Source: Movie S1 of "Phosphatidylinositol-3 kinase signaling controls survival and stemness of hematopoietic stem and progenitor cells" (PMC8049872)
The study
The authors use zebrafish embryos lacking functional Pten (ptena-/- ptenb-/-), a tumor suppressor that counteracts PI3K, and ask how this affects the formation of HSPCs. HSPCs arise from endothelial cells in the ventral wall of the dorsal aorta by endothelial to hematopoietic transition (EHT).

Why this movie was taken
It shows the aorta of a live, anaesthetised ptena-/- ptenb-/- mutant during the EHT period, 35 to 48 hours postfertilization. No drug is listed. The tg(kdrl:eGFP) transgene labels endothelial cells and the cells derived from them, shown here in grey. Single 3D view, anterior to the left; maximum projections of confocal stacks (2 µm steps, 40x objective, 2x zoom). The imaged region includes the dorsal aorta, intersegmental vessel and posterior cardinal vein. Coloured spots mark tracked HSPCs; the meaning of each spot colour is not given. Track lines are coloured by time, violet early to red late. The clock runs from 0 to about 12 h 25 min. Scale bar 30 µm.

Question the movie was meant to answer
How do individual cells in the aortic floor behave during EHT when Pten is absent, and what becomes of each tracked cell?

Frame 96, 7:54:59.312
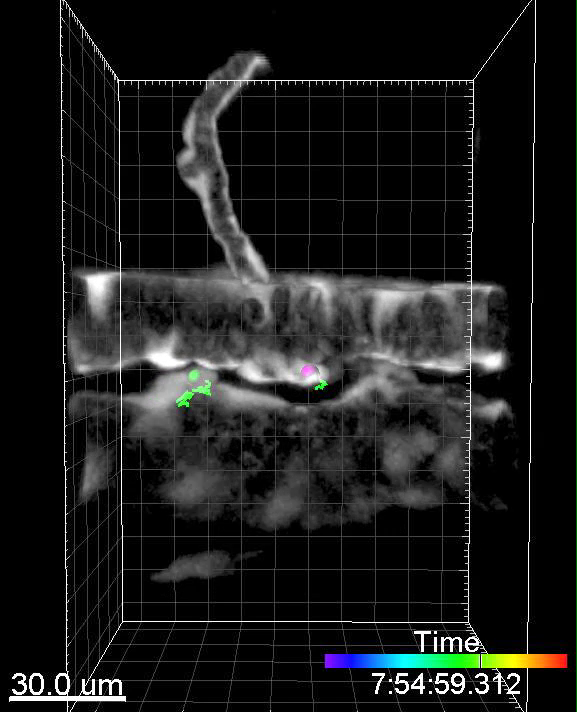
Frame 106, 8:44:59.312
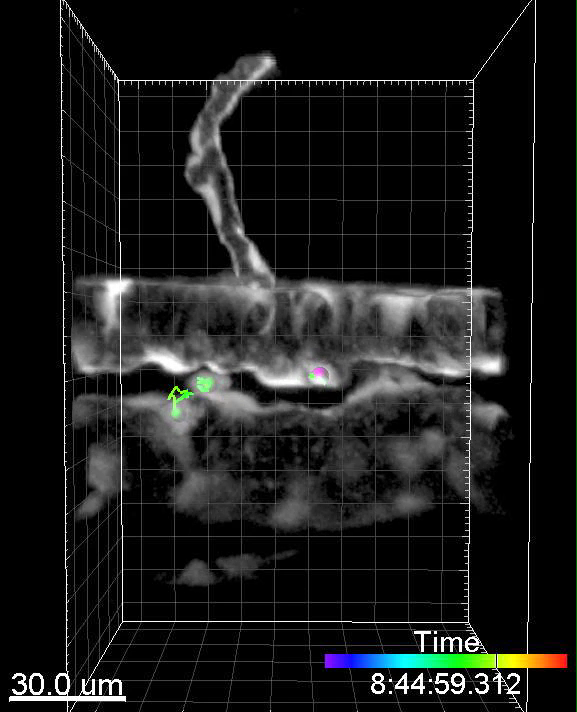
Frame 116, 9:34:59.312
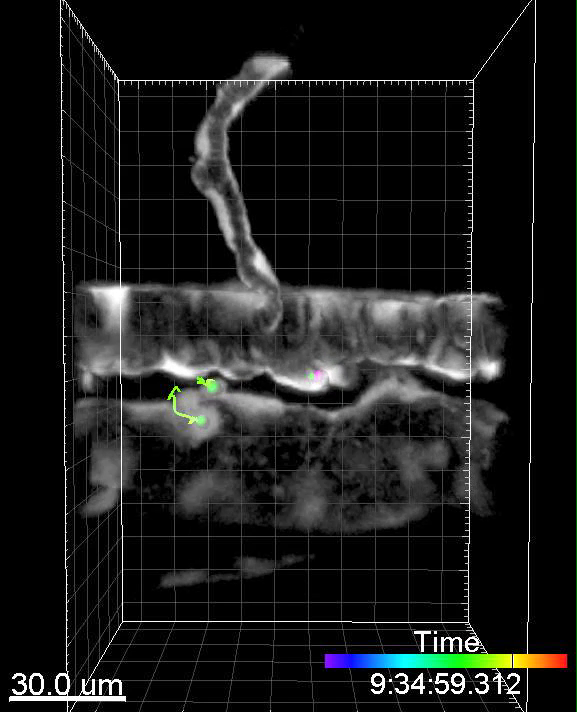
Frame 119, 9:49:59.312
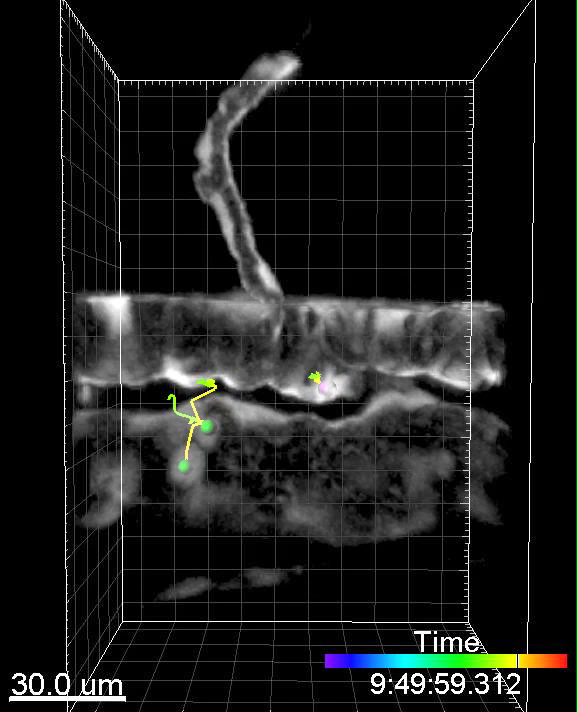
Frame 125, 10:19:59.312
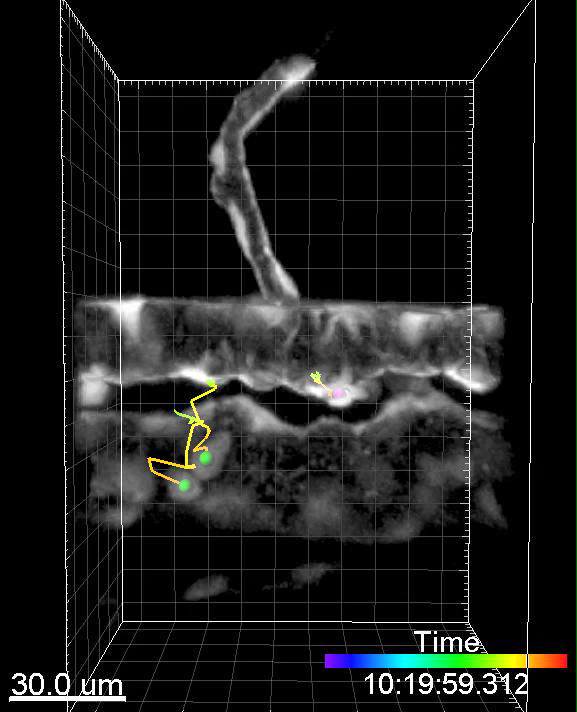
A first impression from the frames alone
Both probable daughters enter through the same stretch of vein roof about an hour apart. The daughters wait for hours between the vessels. One drops below the roof line at about 8:45-8:55 and the other by 9:50, on overlapping track segments. The second descends within about 10-15 minutes after hours of little movement, which suggests that opening of a portal, not motility, limits entry. The first cell may leave an opening, or the roof may offer a preferred site such as a junction. Projection hides the pore.

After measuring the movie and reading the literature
Two neighbouring blood stem cells enter vein successively
In one mutant zebrafish embryo, two neighbouring newborn blood stem cells, probably sisters, dropped into the outline of the vein about an hour apart and 4-5 micrometres apart in the flat image, but the movie cannot show whether they used the same opening.

The tests that would settle this, crossing depth and roof junctions, cannot be run on this rendered movie. The one test of the site that could be run came out against a distinct weak spot. The evidence is 1 pair of cells in 1 mutant embryo.

Newborn blood stem cells leave the aortic floor, rest in the space beneath it and then enter the vein. Here one tracked cell becomes two at about 4 h 25-30 min. I treat them as siblings, which is likely but unproven. They remain between the vessels for about four hours.

Cell A crosses the roof line at about 8:35-8:45 and parks below it. Cell B stays almost still for another hour. At frames 113-116 it extends a lobe down and forward, then in frames 117-118 moves about 5 µm per frame and lies inside the vein outline. After drift correction the crossings are 4-5 µm apart along the vessel and 61-69 min apart. A tissue shift occurs at the same moment but does not account for the movement. The sequence is therefore real in projection; passage through the same piece of roof is not shown.

The first reader inferred that opening of a portal, not motility, limits entry. No opening is seen, and B deforms and moves before it descends, so the movie does not support that inference, though it cannot exclude it. I first thought a weak stretch of roof existed hours earlier. It does not coincide with either crossing: A passes near x=170 and B near x=189, while the weak signal is centred near x=200, and B moved away from it. Similar low signal occurs elsewhere along the roof. I also considered that A, parked below, held B back. B's large step precedes A's by one frame, so this is weak.

The plainest account is proximity: cells starting 8 µm apart will cross close together. B's 4.6 µm sideways step towards A's route is the one feature this does not predict, and it is a single event.

Neither other movie shows a pair entering in turn (0 of 2), but both are drug-treated and poorly suited to test it. The source paper text and figures examined do not discuss entry site or order. Sequential use of one endothelial site is known for neutrophils, and paired exit from the aorta is known in zebrafish. What remains new is one timed example. A junction reporter with optical sections, over many sibling and unrelated pairs, should compare crossing distance with starting distance.

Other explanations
Percentages are judgements.
1. Shared preferred site, such as a junction (about 15%). For: crossings 4-5 µm apart, B's sideways step. Against: no weak roof signal specific to the crossing points; B moved away from the weak stretch at x=200; 1 pair.
2. A's passage leaves an opening that B uses (about 8%). For: order, and B's step towards A's route. Against: an hour's delay; no gap seen.
3. Queue: A parked below delays B (about 8%). For: both move within frames 116-118. Against: B's large step precedes A's by one frame.
4. Tissue shift moves B (about 7%). For: shift at 116-119. Against: about 10 µm of movement remains after correction; B's lobe starts at 113; A crossed with no comparable sustained shift.
5. Cells pass at different depths or beside the vein (about 5% as the main account; not excluded under any other). Later positions of both cells within the vein outline are weak evidence against.
6. Tracker swap (about 2%): bodies stay separable.
Macrophage-made matrix openings could underlie 1 or 2: MMP-9 from macrophages is reported as needed for HSPC intravasation. Macrophages are unlabelled here.

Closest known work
Nearest: PMC8437435 (opened). Once one neutrophil crosses at a junctional protrusion, others follow and use the same exit site. Same: sequential crossing at one place. Differs: inflamed endothelium, leukocyte exit, junctions imaged.
PMC10407253 (opened): a second neutrophil often crosses near the same endothelial cell within 5 min of the first. Differs likewise.
PMC11136496 (opened): dividing EHT cells appear as pairs leaving the aortic wall sequentially. Same tissue and pairs; aortic exit, not vein entry.
PMC6105311 (opened): mitosis in the subaortic space in 31% of sequences, then amoeboid migration; makes the sibling and motility readings ordinary.
PMC8115330 (opened): macrophage MMP-9 enables HSPC intravasation; no shared site in passages read.
PMC9524573 (opened): no match for vein, daughter or intravasat.
PMC11294460, PMC10205706 (abstract openings only): preferred sites for dendritic cells and sporozoites.
Left as new: only a single timed example of two probable siblings entering the vein outline near each other.

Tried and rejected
Pre-existing weak roof site: my own first reading, withdrawn. The weak stretch is not where either cell crossed, and similar low signal occurs elsewhere along the roof. The roof measure is confounded by the cells and overlays, so it does not disprove a small pore; it does register A's body when A fills the band at frames 105-117.
Queue behind A: lowered, because B's large step comes one frame before A's.
Drift as the whole cause: rejected. Tracker jump without cell movement: rejected. Second sequential pair in S2 or S3: none seen. Ten literature searches found no report of siblings sharing a vein-entry site; this covers open titles and abstracts only.

